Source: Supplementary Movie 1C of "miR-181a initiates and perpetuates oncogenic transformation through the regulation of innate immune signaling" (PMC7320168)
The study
The authors work with human fallopian tube secretory epithelial cells, a proposed origin of high grade serous ovarian cancer, and test what the microRNA miR-181a does in them. The FT237 line is patient-derived and immortalised (hTERT overexpression, TP53 knockdown, mutant CDK4), not transformed.

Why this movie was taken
It belongs to a set of three that follows nuclear shape before and after division in cells with a scramble control (1A), stable miR-181a overexpression (1B), or miR-181a overexpression plus a stably expressed miR-181a inhibitor, the antagomiR (1C, this movie). Green is SV40-GFP (CellLight Nucleus-GFP, delivered by BacMam), used to mark the nucleus; the grey image appears to be transmitted light. Single panel, live widefield imaging. The printed clock runs from 0 to 3 h over 91 frames, about 2 min apart. Scale bar 25 µm.

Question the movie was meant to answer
In a cell carrying both miR-181a and its inhibitor, what does the nucleus look like before division, and what do the daughter nuclei look like afterwards?

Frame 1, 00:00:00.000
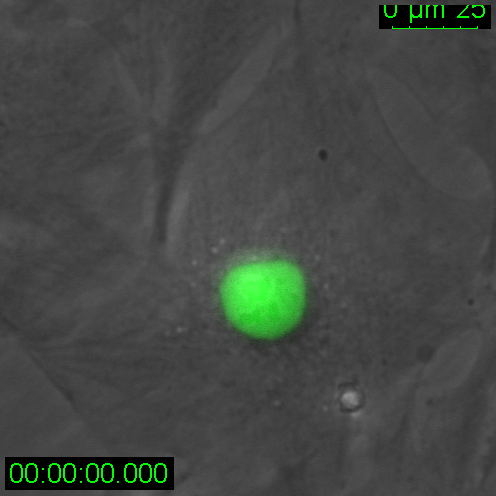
This is a fallopian tube secretory epithelial cell about to be followed through division. It carries excess miR-181a, which represses mRNAs it pairs with, and an antagomiR meant to block that by binding the microRNA, so the test is whether blocking it leaves nuclear shape regular. TP53 knockdown and mutant CDK4 weaken the brakes on the cell cycle, so such cells may keep cycling even with nuclear damage.

SV40-GFP carries a nuclear localisation signal. Importins bring it through the pores, and an intact envelope and continued import keep it concentrated inside, so it reports the nuclear compartment rather than the chromosomes. In an open mitosis it should spill into the cytoplasm when the envelope breaks down, then return as daughter nuclei rebuild their envelopes and resume import.

The cell has not yet broken down its envelope: SV40-GFP fills one sharply bounded nucleus about 24 by 22 µm. Its outline is smooth and rounded, slightly flattened on one side, with no evident lobes, blebs or micronuclei. Transmitted light shows two dark bodies inside it, roughly 3 to 6 µm long and probably nucleoli, beside a paler, rimmed body about 7 µm long that could be another nucleolus or a fold of the envelope. The brighter area in the overlay lies over that paler body, where the display is near saturation, so it is not evidence of extra reporter. The cell still appears flat and spread among neighbours without visible GFP, consistent with interphase, probably G2 if division is near.

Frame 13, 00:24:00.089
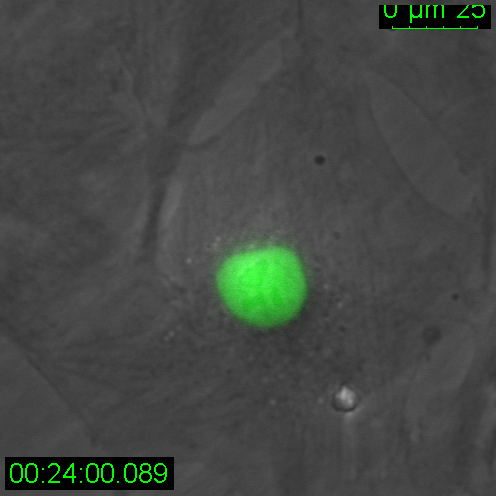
The nucleus keeps its envelope closed and its import running for these 24 minutes, with little sign yet of mitotic change. SV40-GFP stays concentrated behind a sharp boundary with no rise in the surrounding cytoplasm, and falls only about 6%, which slow bleaching could explain.

The darker marks that become easier to see across the nucleus are not new. They are the same two dark bodies present at the start, and they show through better as the overlying signal comes down from saturation. They and the paler rimmed body keep their shapes and contrast throughout. If the dark ones are nucleoli, as their size and darkness suggest, the cell has not yet dismantled its nucleoli, which usually come apart during prophase. SV40-GFP shows no local gap over them and no chromosome-like pattern, so condensation cannot be claimed; widefield blur would hide small gaps.

The outline flexes a little along its flatter side but forms no lobes or blebs, so this nucleus still looks regular before division. In other cells, nuclei flicker inward more in late G2 and early prophase as chromatin condenses (PMC10338514), so the flexing fits a cell near mitosis without proving it. The cell remains spread, without evident mitotic rounding.

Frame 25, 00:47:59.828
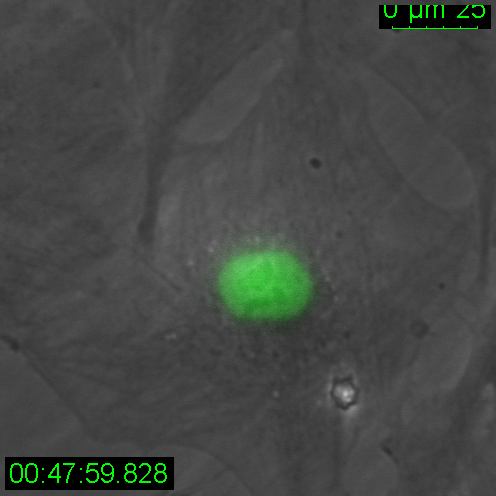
The nucleus has probably reached late prophase, and its envelope is probably losing its barrier, but it has not broken down. For about the first 12 minutes it changes little. It then shortens along one axis, from roughly 22 to 20 µm, while its long axis grows from about 25 to 27 µm, giving a smooth oval. From about 38 to 40 minutes SV40-GFP dims at a rising rate and loses about a quarter of its nuclear level by 48 minutes, as the boundary softens and a faint perinuclear signal begins to appear.

Early leakage through pores best explains this. The nuclear area hardly changes, and the dark and paler bodies inside stay crisp, so a focus shift fits poorly; the acceleration argues against steady bleaching. Escaping reporter would be spread through a large, thin cytoplasm and mostly fall below the display floor. In chicken cells, a nuclear-import reporter likewise leaks while the lamina still looks continuous, before visible condensation (PMC8823707).

The bodies' persistence means that, if they are nucleoli, they outlast the first loss of barrier here. In other cells, dynein on the envelope pulls along microtubules from separating centrosomes and deforms the nucleus before breakdown; similar forces could flatten this one.

No lobes or micronuclei have appeared, and the cell is still spread.

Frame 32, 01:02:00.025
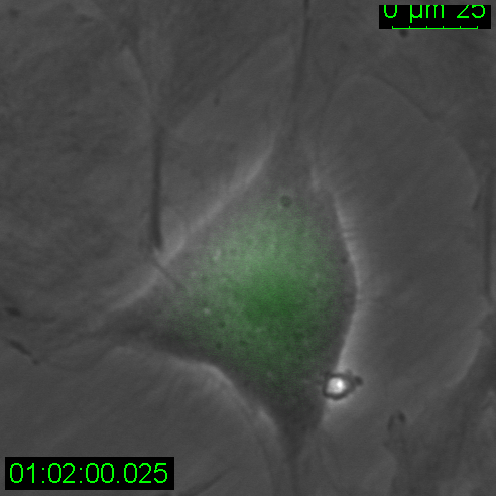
The cell has broken down its nuclear envelope and entered open mitosis. SV40-GFP fades from the nucleus over about 10 minutes while signal rises around it, and from about 58 minutes no sharp nuclear boundary remains and the reporter spreads through the cell body. In other cells, pores are dismantled first and the membrane then ruptures, which could explain a gradual loss followed by a vanishing edge.

The dark bodies inside the nucleus lose contrast over the same minutes: they are still plain at 50, weaken from about 52 to 56, and are gone by 58. If they are nucleoli, the cell dismantles them as the envelope fails, as expected when Cdk1 shuts down ribosome production.

Rounding follows: from about 56 minutes the margins pull inward, leaving tapering tails and fine retraction fibres along one side. Mitotic cells typically loosen focal adhesions while cortical actomyosin tension and osmotic pressure rise, making room for a spindle.

A central zone about 15 µm wide stays richer in reporter and poorer in granules. It probably holds the chromosomes and assembling spindle, which exclude organelles, though greater cell thickness could also strengthen its signal. Nuclear shape cannot be judged until envelopes reform; until breakdown I saw no lobes or micronuclei.

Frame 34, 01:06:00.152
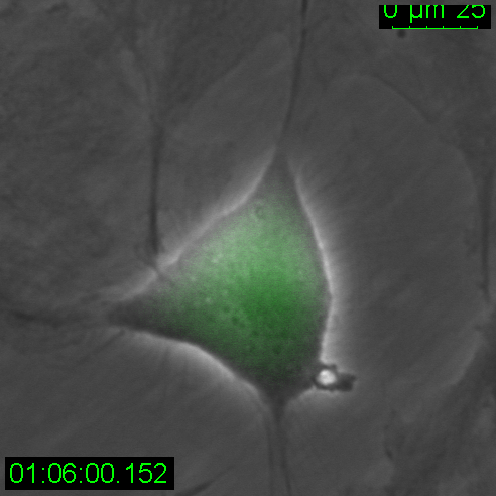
The cell is rounding up quickly, pulling its spread body into a thicker, three-cornered mass. One long side retracts about 7 µm in 4 minutes and the lower corner narrows to a stalk, while the opposite side barely moves. The uneven retraction suggests that adhesions are released at different times, and the thin tails left at the corners probably remain attached. Such tethers preserve a memory of the interphase footprint in other cells, helping orient the spindle and guide respreading after division.

SV40-GFP grows brighter and reaches closer to the margins, with no nuclear boundary returning. This is best explained by the same reporter being packed into a smaller, deeper cell, since widefield imaging sums signal through depth; resumed import should instead produce a sharp-edged compartment. The strengthening bright rim of the cell also fits thickening.

The granule-poor centre persists, consistent with a spindle region, but neither a metaphase plate nor separating chromosomes can be made out. Prometaphase is the likeliest stage.

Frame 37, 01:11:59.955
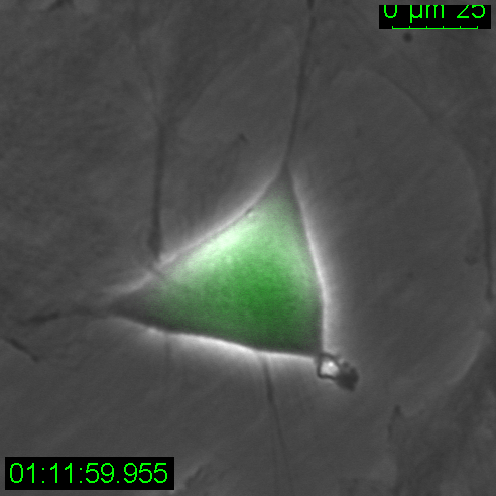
The cell keeps rounding, drawing its lower corner in by about 13 µm, roughly half of that in the last 2 minutes. The speeding up suggests that an adhesion gave way while cortical actomyosin tension kept pulling. The stalk there has become a thin fibre joined to a nearly straight margin, and the upper corner also shortens, whereas the side corner hardly moves. This supports uneven adhesion release with retraction tethers left behind. About 14 minutes after envelope loss the cell is still three-cornered, so its remaining anchors probably still resist that tension.

SV40-GFP strengthens through the shrinking cell without forming a bounded compartment, as expected if a freely mixed reporter is packed into a deeper body. The new pale patch along one margin appears mostly in transmitted light, so it probably marks thickening rather than chromatin or returning import. Granules blur as the cell deepens, making the presumed spindle region harder to identify. Prometaphase or metaphase are both possible; no chromosome separation, furrow or daughter nuclei are visible.

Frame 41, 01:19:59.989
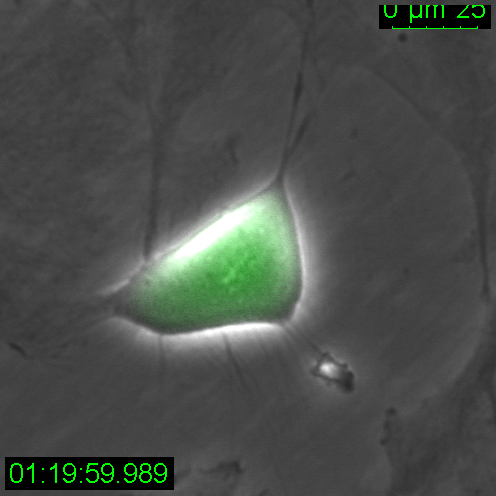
The cell gives up another strong anchor and keeps rounding. The corner beside the small refractile body barely moves for about 4 minutes, then retreats about 12 µm, mostly in the last 4 minutes, leaving thin strands strung back to it. This hold and release fits actomyosin tension pulling against an adhesion until it yields. The margin there becomes convex, while the other two corners shorten less and keep their tethers, and several retraction fibres mark the former footprint.

A faint granular band, about 12 µm long, emerges in the middle of the cell over the last 4 to 6 minutes. It could be chromosomes gathering toward a metaphase plate, but without a DNA label it could equally be granules or surface texture coming into focus. It does not separate into two masses.

SV40-GFP remains spread through the cell with no sharp-edged compartment. The cell is therefore still in open mitosis about 22 minutes after envelope loss, with no furrow or daughter nuclei to judge.

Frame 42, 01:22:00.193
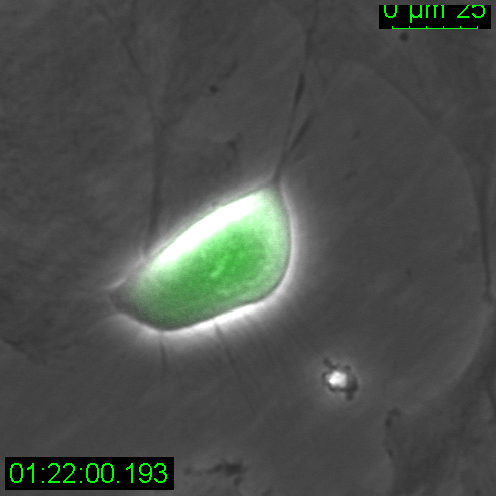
The cell breaks free of its anchor beside the small refractile body and becomes a smoother, plumper oval. The former corner there pulls back about 8 to 9 µm in 2 minutes and rounds off. The strands joining it to that body are no longer visible, while the body shifts about 3 µm away from the cell and becomes more compact. Movement in opposite directions suggests that a link under tension has given way, supporting the earlier picture of cortical actomyosin pulling against adhesions. The other two corners hardly move and keep their tethers, so the cell remains elongated between them.

The central band persists as a narrower streak about 8 µm long and shifts with the cell, making an internal structure somewhat likelier than surface texture. It could be a metaphase plate seen edge-on, but its identity remains unproven and it has not split.

SV40-GFP stays throughout the deepening cell without a bounded compartment, so there is no sign yet of envelope rebuilding about 24 minutes after breakdown.

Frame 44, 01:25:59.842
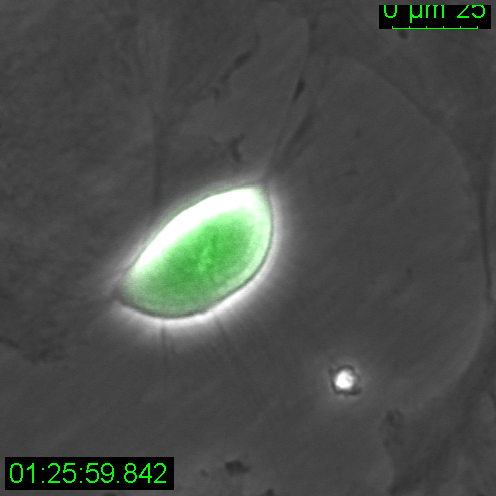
The cell keeps rounding between its last two strong tethers, turning from a blunt oval into a lemon shape as its cortex evens out. The freed side draws in about 5 µm, steadily over both 2-minute steps, while the opposite margin, nearly straight before, bows outward by a similar amount. The cell therefore redistributes volume rather than simply shrinking, as expected when tension and internal pressure act on a surface with few remaining anchors. The two pointed ends move only 2 to 3 µm, and the retraction fibres along the lower side persist.

The central streak moves with the cell and seems to tilt from nearly along the long axis to more oblique. If it is a metaphase plate, the spindle could be turning toward the axis set by the tethers, as happens in other elongated cells, but granules being carried along could look the same. It stays single.

SV40-GFP remains spread without a bounded compartment, about 28 minutes after breakdown, so I see no anaphase, furrow or daughter nuclei.

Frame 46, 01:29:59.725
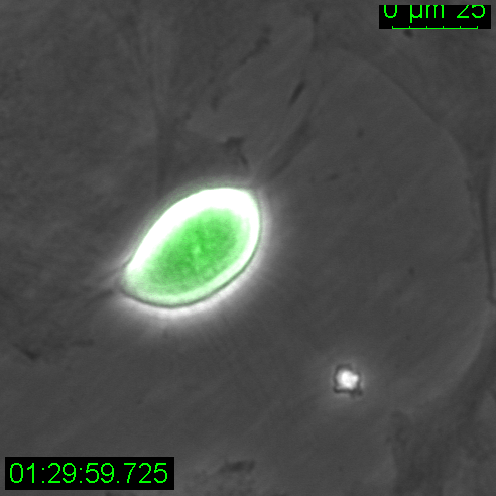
The cell is still rounding, now by drawing in its two pointed ends. Its long axis shortens from about 55 to 47 µm in 4 minutes while its width changes little, so the lemon shape becomes more egg-like. The upper end blunts and its tether is harder to see, while the opposite end recedes but stays pointed, with strands still attached. This suggests that the last anchors are yielding gradually to cortical tension, rather than snapping as earlier ones seemed to. A bright rim now runs almost all the way round, consistent with steeper sides and a taller cell.

The faint central streak travels with the cell, stays oblique and remains single. Its persistence keeps an edge-on metaphase plate plausible but does not prove it. The cell may be waiting for its last kinetochores to attach and satisfy the spindle checkpoint, which this movie cannot show.

SV40-GFP remains unbounded about 32 minutes after breakdown, with no furrow or daughter nuclei.

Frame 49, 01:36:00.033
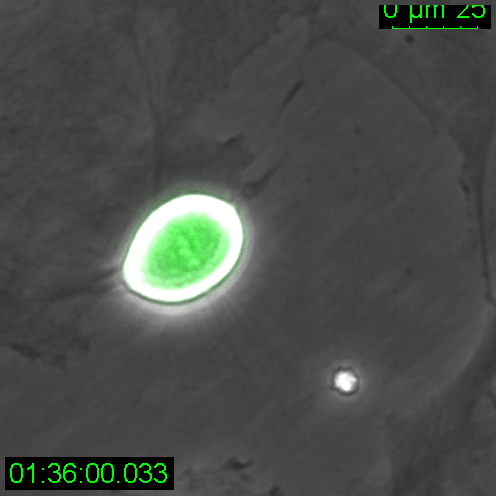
The cell is nearly finished rounding, and its interior now looks more like a metaphase spindle set along its long axis. The upper end recedes about 5 µm at a steady pace while the opposite end stays almost fixed by its remaining strands, though its point blunts. The long axis therefore shortens from about 47 to 40 µm with little change in width, which suggests gradual loss of adhesion on one side under cortical tension.

The central structure turns and becomes clearer, ending as an oblique band about 12 µm long, roughly across the cell's long axis. A plate across the spindle axis would look like this, so metaphase is now likelier. The band is seen in transmitted light only, as a thin dark line beside a bright streak; the reporter runs smoothly across the same place wherever it is not saturated, so it neither marks nor outlines the chromosomes. The dark line may be the better candidate for chromatin, which is dense. Focus effects or granules remain possible, and I would not read the paired lines as sister separation.

SV40-GFP remains unbounded about 38 minutes after breakdown, with no furrow or daughter nuclei.

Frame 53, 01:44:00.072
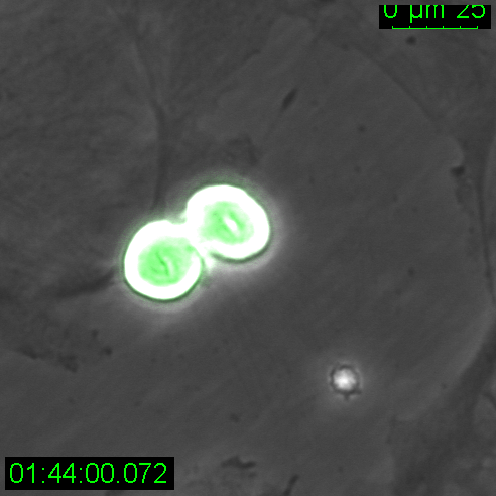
The cell has separated its chromosomes and is dividing in two. The oblique band becomes indistinct at about 1:38, and by 1:40 two bands lie about 15 µm apart across the long axis. This strongly supports the metaphase reading and places anaphase onset about 40 minutes after envelope breakdown. It implies that the spindle checkpoint was satisfied, releasing APC/C to trigger cohesin cleavage.

The bands reach about 20 to 23 µm apart while the cell lengthens from about 40 to 46 µm. A shallow waist at 1:40 becomes a clear furrow by 1:42 and a narrow neck by 1:44, as expected when the central spindle activates RhoA and an actomyosin ring between the chromosome sets. The halves are nearly equal and lie along the axis of the last two tethers, fitting orientation by the old footprint.

SV40-GFP enters both daughters but forms no bounded compartment, so the paired streaks are probably chromatin, not nuclei with working import. I see no lagging mass or bridge, though small ones would be hidden by the bright rims.

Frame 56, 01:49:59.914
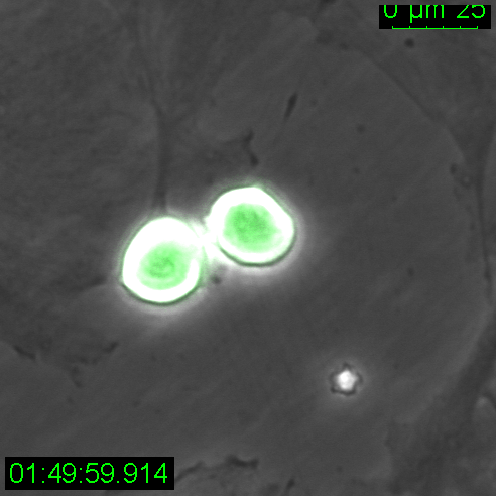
The cell has finished constricting its furrow and entered telophase, leaving two rounded daughters joined by a thin bridge. By 1:46 a gap opens between them, crossed by bright strands. Their centres then separate from about 22 to 28 µm, nearly all by the upper daughter moving while its sister stays put. The lower daughter may be better anchored, or its partner may be starting to crawl away. The bridge probably holds bundled spindle microtubules around a midbody, as in other animal cells; I see no abscission.

The paired streaks seen in transmitted light stay clear at 1:46, weaken first in the upper daughter at 1:48, and are gone or barely traceable by 1:50. Chromatin decondensing could do this, but rotation of the chromosome plates or a focus change could erase the streaks too. The mottled middle left in each daughter is only the part of the cell inside the bright rim, so I do not read it as a nucleus.

SV40-GFP still shows no sharp-edged concentration, about 10 to 12 minutes after anaphase onset. Import has therefore not visibly resumed, though bright rims and near-saturated signal could hide an early rise, and daughter nuclear shape cannot yet be judged.

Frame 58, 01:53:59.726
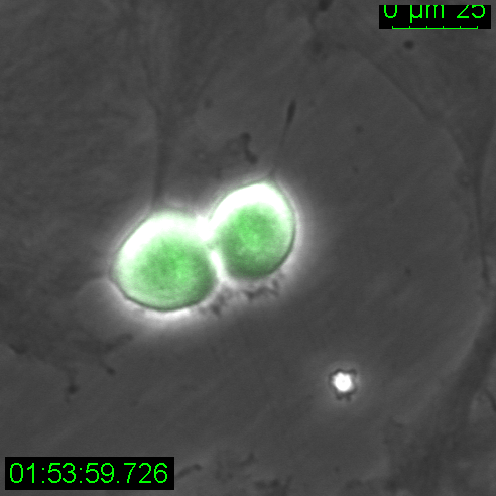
The daughters are starting to flatten and respread, the early part of mitotic exit as Cdk1 activity falls and adhesions probably rebuild. Their centres stay about 28 µm apart, but each body broadens, the lower one from roughly 24 to 31 µm along its longest dimension, so the gap shrinks to a narrow seam. That argues against the upper daughter crawling away. The shrinking phase halo also fits thinner, less steep edges.

Each daughter draws out a point where a thin strand meets it, supporting respreading along retained tethers. Small dark, ruffled projections grow beside the seam, probably new protrusions, though remnants of retraction fibres could look similar. The bridge is hidden, so abscission cannot be judged.

SV40-GFP begins to gather in a soft patch in each daughter by 1:54, about 14 minutes after anaphase onset, where it was still smooth at 1:52. The patch is clearest in the upper daughter; in the lower it is elongated and lies toward the seam rather than at the thickest middle. This is probably import resuming into young nuclei, since thickness alone would favour the centre, although the patches are still faint. No sharp nuclear boundary is visible, so daughter nuclear shape remains unreadable.

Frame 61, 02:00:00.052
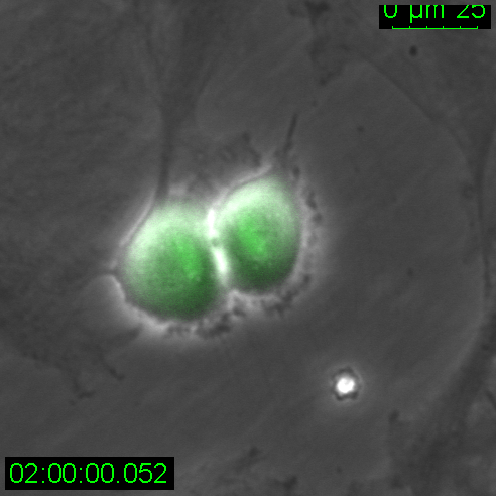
The daughters are probably rebuilding working nuclei. The soft SV40-GFP patches that began at 1:54 sharpen into an elongated patch in each daughter, distinct by 2:00, about 20 minutes after anaphase onset. The surrounding cytoplasm darkens, as expected if importins draw reporter through new pores, although cell thinning and a fading halo also contribute.

The patches are about 14 µm long and 8 µm wide, roughly parallel and about 20 µm apart, so they match the separated chromosome plates in orientation and spacing. Envelopes sealing around disc-like chromatin seen edge-on could give this shape, so it is not evidence of abnormality. Their edges are still too soft to judge lobes or small micronuclei.

Respreading advances as ruffled projections appear along the upper daughter's outer margin and the lower daughter's underside, reaching about 5 µm out. This growth favours new actin-driven protrusions over remnants of retraction fibres. A small spot interrupts the bright seam and may mark the midbody; abscission cannot be judged.

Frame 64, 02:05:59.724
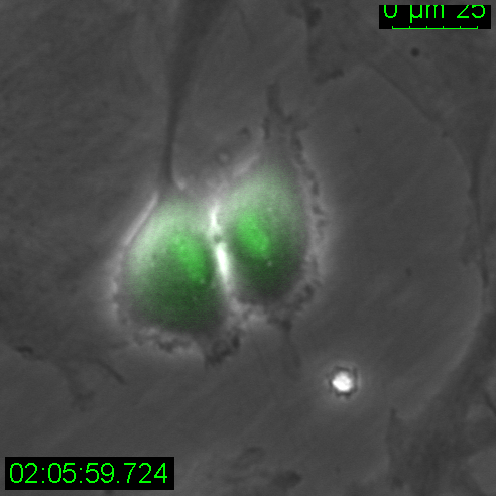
The daughters keep SV40-GFP in rebuilt nuclei while their cytoplasm loses it, so their envelopes and pores are probably working. Each elongated patch gains contrast and a clearer edge, most visibly from 2:04. The gain comes from the cytoplasm, which dims by about a fifth while the nuclear level holds steady. Cell thinning could explain part of the dimming, but not the sharpening boundary. The patches have not yet swollen: measured at half height they stay about 14 to 15 µm long and 8 µm wide, so any expansion from decondensing chromatin and imported protein is still to show.

Both nuclei are of similar size, with no obvious large lobes or bridge. A spot about 1 µm across lies at the seam-side tip of the lower nucleus, and another sits just beyond the matching end of the upper one. The upper spot appears in transmitted light without reporter above background, and the lower one does not stand out in the reporter, so granules or vesicles are likelier than micronuclei with working import. A micronucleus unable to import could still look like this.

Respreading continues: the upper daughter sends a ruffled lamella along its old tether, and the lower daughter's pointed side corner becomes a ruffled edge. The spot in the seam stays put, favouring a midbody and a still-unresolved abscission.

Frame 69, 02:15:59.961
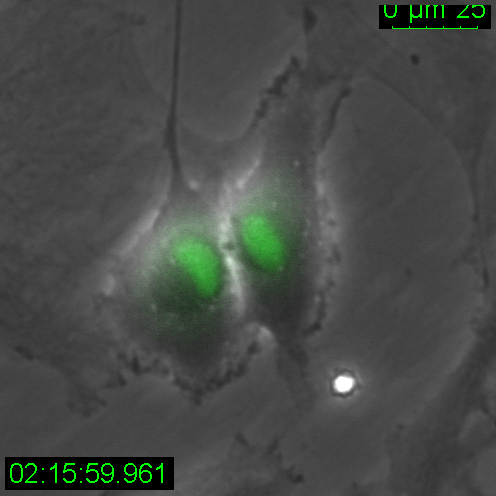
The daughters are enlarging their rebuilt nuclei, probably by sustained import. The cytoplasm loses nearly half of its SV40-GFP while the nuclear level hardly changes over an area about 30% larger, so each nucleus holds more reporter above its surroundings. Each grows to roughly 18 by 10 µm behind a sharp edge, about 36 minutes after anaphase onset. In other cells, imported proteins and decondensing chromatin drive this growth, and flattening of the cell probably widens the outline too.

The upper nucleus is now a smooth oval. Its sister is slightly bean-shaped, with a very shallow hollow, only about 0.2 to 0.3 µm deep, facing away from the seam. That side faced its spindle pole, so chromatin curving around the centrosome could explain the dent; I would not call it an abnormal lobe.

The spot at the lower nucleus's tip is no longer distinct, but a tiny one remains beside the upper nucleus. It still carries no clear reporter signal, and similar specks across the cytoplasm favour vesicles or granules over micronuclei.

Both daughters advance ruffled lamellae by about 10 µm, pointing to active actin-driven spreading. The presumed midbody persists between them, so abscission remains unresolved.

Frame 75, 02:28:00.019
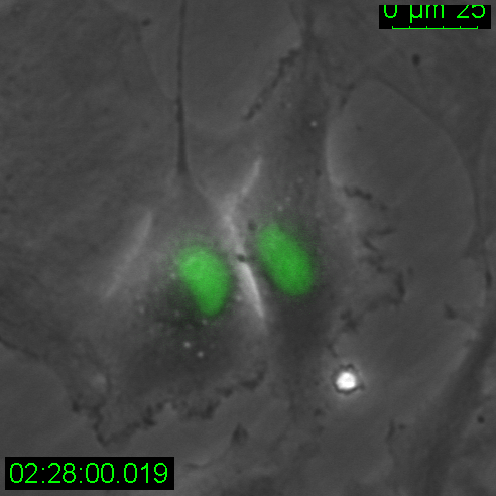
The daughters have settled into early G1-like behaviour, growing their nuclei by continued import while their cell bodies spread. SV40-GFP keeps clearing from the cytoplasm, and both nuclei enlarge gradually to about 22 by 13 µm, though flattening probably adds to that area. Each nucleus's total signal above its surroundings rises by more than half, which flattening alone should not produce in widefield. The upper nucleus remains a smooth oval. Its sister keeps its shallow outer hollow, about 0.3 to 0.4 µm deep, as it grows into a rounded wedge. The dent therefore becomes less conspicuous relative to the larger nucleus but does not fill in.

The tiny spot beside the upper nucleus is no longer distinct, and small bright specks move through the lower daughter's cytoplasm, so vesicles look likelier still than micronuclei.

From about 2:20 the upper daughter puts out spikes along its outer side, then fills in a ruffled lamella reaching up to 20 µm farther. Its nucleus shifts that way, widening the distance between nuclear centres from about 20 to 24 µm, probably because cytoskeletal forces recentre it as the cell spreads. The presumed midbody stays in the seam, so the daughters may still be connected.

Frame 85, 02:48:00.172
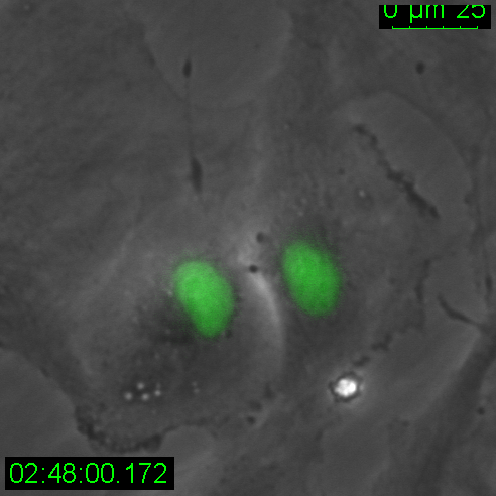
The daughters keep flattening into early G1, and their nuclei become broader and rounder. Each widens from about 14 to 15.5 µm at its visible outline; the lower one also lengthens slightly while the upper one shortens. SV40-GFP stays sharply confined, so both envelopes hold. Continued import and decondensation probably contribute, but flattening under a spreading cell could explain much of the widening.

The upper nucleus is a smooth oval. Its sister is egg-shaped and keeps a faint hollow of about 0.3 µm on its outer side, little changed in depth, so it is a mild, lasting feature of this nucleus rather than one seen to disappear. I see no micronuclei or blebs: the cluster of about six specks at the lower daughter's front lies far from the nucleus and lacks evident reporter signal, so macropinosomes or other vesicles are likelier.

The upper daughter merges its spikes into broader ruffled fronts and advances another 10 to 15 µm. The distance between nuclear centres widens from about 24 to 32 µm, showing that the daughters are moving apart. The bright seam fades above the presumed midbody, suggesting lower, overlapping edges, but the midbody remains, so abscission is still unresolved. The dark strand touching the lower daughter's upper edge thins into a beaded thread. It ended here before mitosis began and broadens away from the daughters, so it is probably a neighbour's process being withdrawn rather than this daughter's own tether.

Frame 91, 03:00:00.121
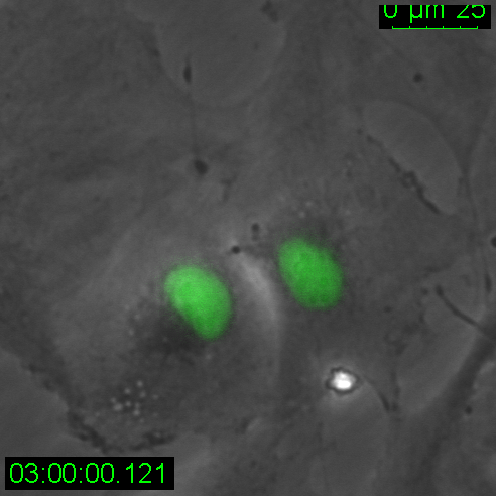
The daughters end the movie in early G1-like interphase with closed, working nuclei, about 80 minutes after anaphase onset. SV40-GFP stays sharply confined, and both nuclei hold at about 23 by 16 µm while their long axes tilt slightly, so rapid expansion has slowed. The upper one is a smooth oval; its sister keeps a slightly flattened outer side. I see no lobes, blebs or micronuclei, though small ones without reporter could be missed.

The presumed midbody slides about 7 µm along the seam, away from the refractile body. Membrane or cytoskeletal flow could carry it whether the bridge is intact or cut, so abscission stays unresolved. The lower daughter's ruffling front collects more vesicle-like specks, fitting macropinocytosis, while the upper daughter's outer front advances slightly.

So one regular nucleus produced two largely regular nuclei. This is compatible with the antagomiR protecting nuclear shape, but one division cannot prove rescue without many cells compared across all three conditions.

